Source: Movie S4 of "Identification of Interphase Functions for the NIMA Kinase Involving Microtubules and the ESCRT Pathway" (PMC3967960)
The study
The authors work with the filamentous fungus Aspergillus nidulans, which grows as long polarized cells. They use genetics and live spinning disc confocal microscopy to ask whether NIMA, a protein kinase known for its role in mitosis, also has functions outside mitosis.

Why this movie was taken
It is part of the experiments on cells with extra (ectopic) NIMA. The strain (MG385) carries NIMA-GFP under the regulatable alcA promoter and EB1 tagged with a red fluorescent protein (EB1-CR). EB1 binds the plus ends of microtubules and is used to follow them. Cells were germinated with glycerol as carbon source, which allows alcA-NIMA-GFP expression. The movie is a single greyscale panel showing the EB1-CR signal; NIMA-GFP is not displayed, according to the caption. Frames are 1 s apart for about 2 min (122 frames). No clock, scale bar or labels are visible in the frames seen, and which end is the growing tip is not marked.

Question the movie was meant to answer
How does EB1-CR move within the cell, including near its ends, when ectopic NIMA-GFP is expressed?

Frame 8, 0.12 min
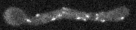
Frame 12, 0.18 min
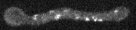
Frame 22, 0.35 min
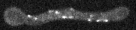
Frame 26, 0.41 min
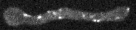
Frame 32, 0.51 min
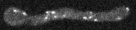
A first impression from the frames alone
All traceable apical turns run in the same sense, like a one-way loop. Frames show every turn I can trace (about six: one probable early in frames 8-12, one in frames 25-38, three in about 52-70, one in 108-122) going out along the same cortex and back along the other, with none seen the opposite way. Apart from the turns, the outbound side also carries slow tipward creepers, and the inbound side carries the convoy spore-ward. Inference: a persistent polarized bundle bent around the apex may set the direction, or one turning end may leave a track for the next. Independent random turns would be expected to go both ways. The sample is small and comes from one cell.

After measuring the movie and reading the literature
Microtubule ends round one tip one way
In one fungal cell making extra NIMA kinase, 5 of 5 clear microtubule-end spots that rounded the growing tip went from the lower to the upper side, but they form only about three independent episodes, so chance or the bent shape of the tip could explain it.

The tests that would settle the cause cannot be run here: no movie shows tubulin together with these turns, and both cells with turns bend the same way.

In Aspergillus nidulans germlings, EB1 marks growing microtubule ends, which normally run to the tip and stop. The source paper reports that ectopic NIMA lets them run around the tip and prints one such turn from this movie. It does not, in the passages read, count turns by direction.

In this one cell, 5 of 5 clear turns go from the lower to the upper side: frames 25-37, 46-62, 57-66, 58-72 and 110-118 (outline kymograph; frames). The last lacks a visible outbound leg. Three overlap in time, leaving about three independent episodes; p is 0.06 for five and 0.25 for three. Several measurements go against the reader's fuller account. The early turn in frames 8-12 is not one: a spot first slides back from the apex on the lower side, then a spot crosses inside the cell. The flanks are not one-way: directional asymmetry is absent on the lower flank (p=0.97), not significant on the upper (p=0.16) and only suggestive at the apex (p=0.037, uncorrected), and a tipward spot on the upper side dies before the apex.

Among four other movies, one leans the same way: Movie S2 has about three lower-to-upper turns and three or four upper-side arrivals that stop at the apex, with one unresolved candidate in the other sense. In nimA7, whose tip also bends up, spots leave the apex on both flanks, which speaks against a general rule. Wild type shows no turns. At the spore end of the present cell one spot circles each way.

My best guess, inferred and about as likely as not, is geometry: both turning tips bend toward the upper side, so ends on the outer wall would be guided around the dome. Chance is close behind. The reader's bundle is neither shown nor excluded. A faint arc in frames 59-65 may be blur or lattice-bound EB1. The turns average 2.4-4.2 px/s, roughly 32-56 µm/min if the captioned 1 s interval holds, against a reported mean of 8.5, which suggests carriage or sliding; but turns in Movie S2 are slow, so this does not repeat.

Next test: score turn direction against bend direction in many tubulin-labelled germlings. Geometry predicts that direction flips with the bend; a track predicts runs of same-direction turns that can reverse.

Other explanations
1) Chance with correlated events, about 35%. For: about three episodes, p=0.25; both flanks used in nimA7. Against: S2 leans the same way, though that is one more cell with an unresolved counter-candidate.
2) A bent polarised bundle or a track left for the next spot (the reader's idea), about 15%. Untested: there is no tubulin channel. For: B, C and D follow the same path close together; a faint arc trails the spots at the apex in frames 59-65; the turns are several times faster than the reported mean EB1 rate, which fits carriage or sliding along an existing filament better than new growth. Against: no arc is visible in the frames I viewed between 70 and 101, yet E follows; the trail may be motion blur or EB1 on the lattice; in S2 turns are slow (about 0.5 px/s read from the kymograph), so the fast speed does not repeat.
3) Cell-wide handedness or an imaging effect, about 5%. Against: both senses at the spore end (one spot each way), negligible drift. Single-plane imaging could still hide reverse turns.

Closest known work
The nearest paper opened is the source, PMC3967960 (passages and Figs 7-9 read): the same movie and the same turning around the tip. What is left as new is only the count by direction (5 of 5 in this cell) and the high speed of the turns. Not opened, abstract openings only: PMC3741187 (Neurospora MTB-3/EB1 comets moving mainly toward the apex) and PMC6216294 (fission yeast kinesins ensuring catastrophe at cell ends); neither opening mentions turn direction. Curling of microtubules around cell ends in polarity and +TIP mutants is established knowledge from memory, not checked in an opened paper. Five searches listed no paper on one-way turning at a hyphal tip; they cover titles and abstracts of open papers only.

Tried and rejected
Drift, bleaching, saturation and duplicate frames as causes: rejected. Frames 8-12 as an apical turn: rejected. Separate outbound and inbound sides: not supported (p=0.97 and 0.16, and tipward spots on the upper side). Handedness of the whole cell: not supported, one spot each way at the spore end. First S2 outline kymograph had its contour cut near the tip and was redone. Method control: the same kind of kymograph in WT shows comets reaching the apex from both sides without turning back, so it can see arrivals from either side. S3 too slow to track. Not done, no calls left: automatic linking of spots, spot-level count for nimA7, tubulin trace around the nimA7 apex, opening the supplementary PDFs.

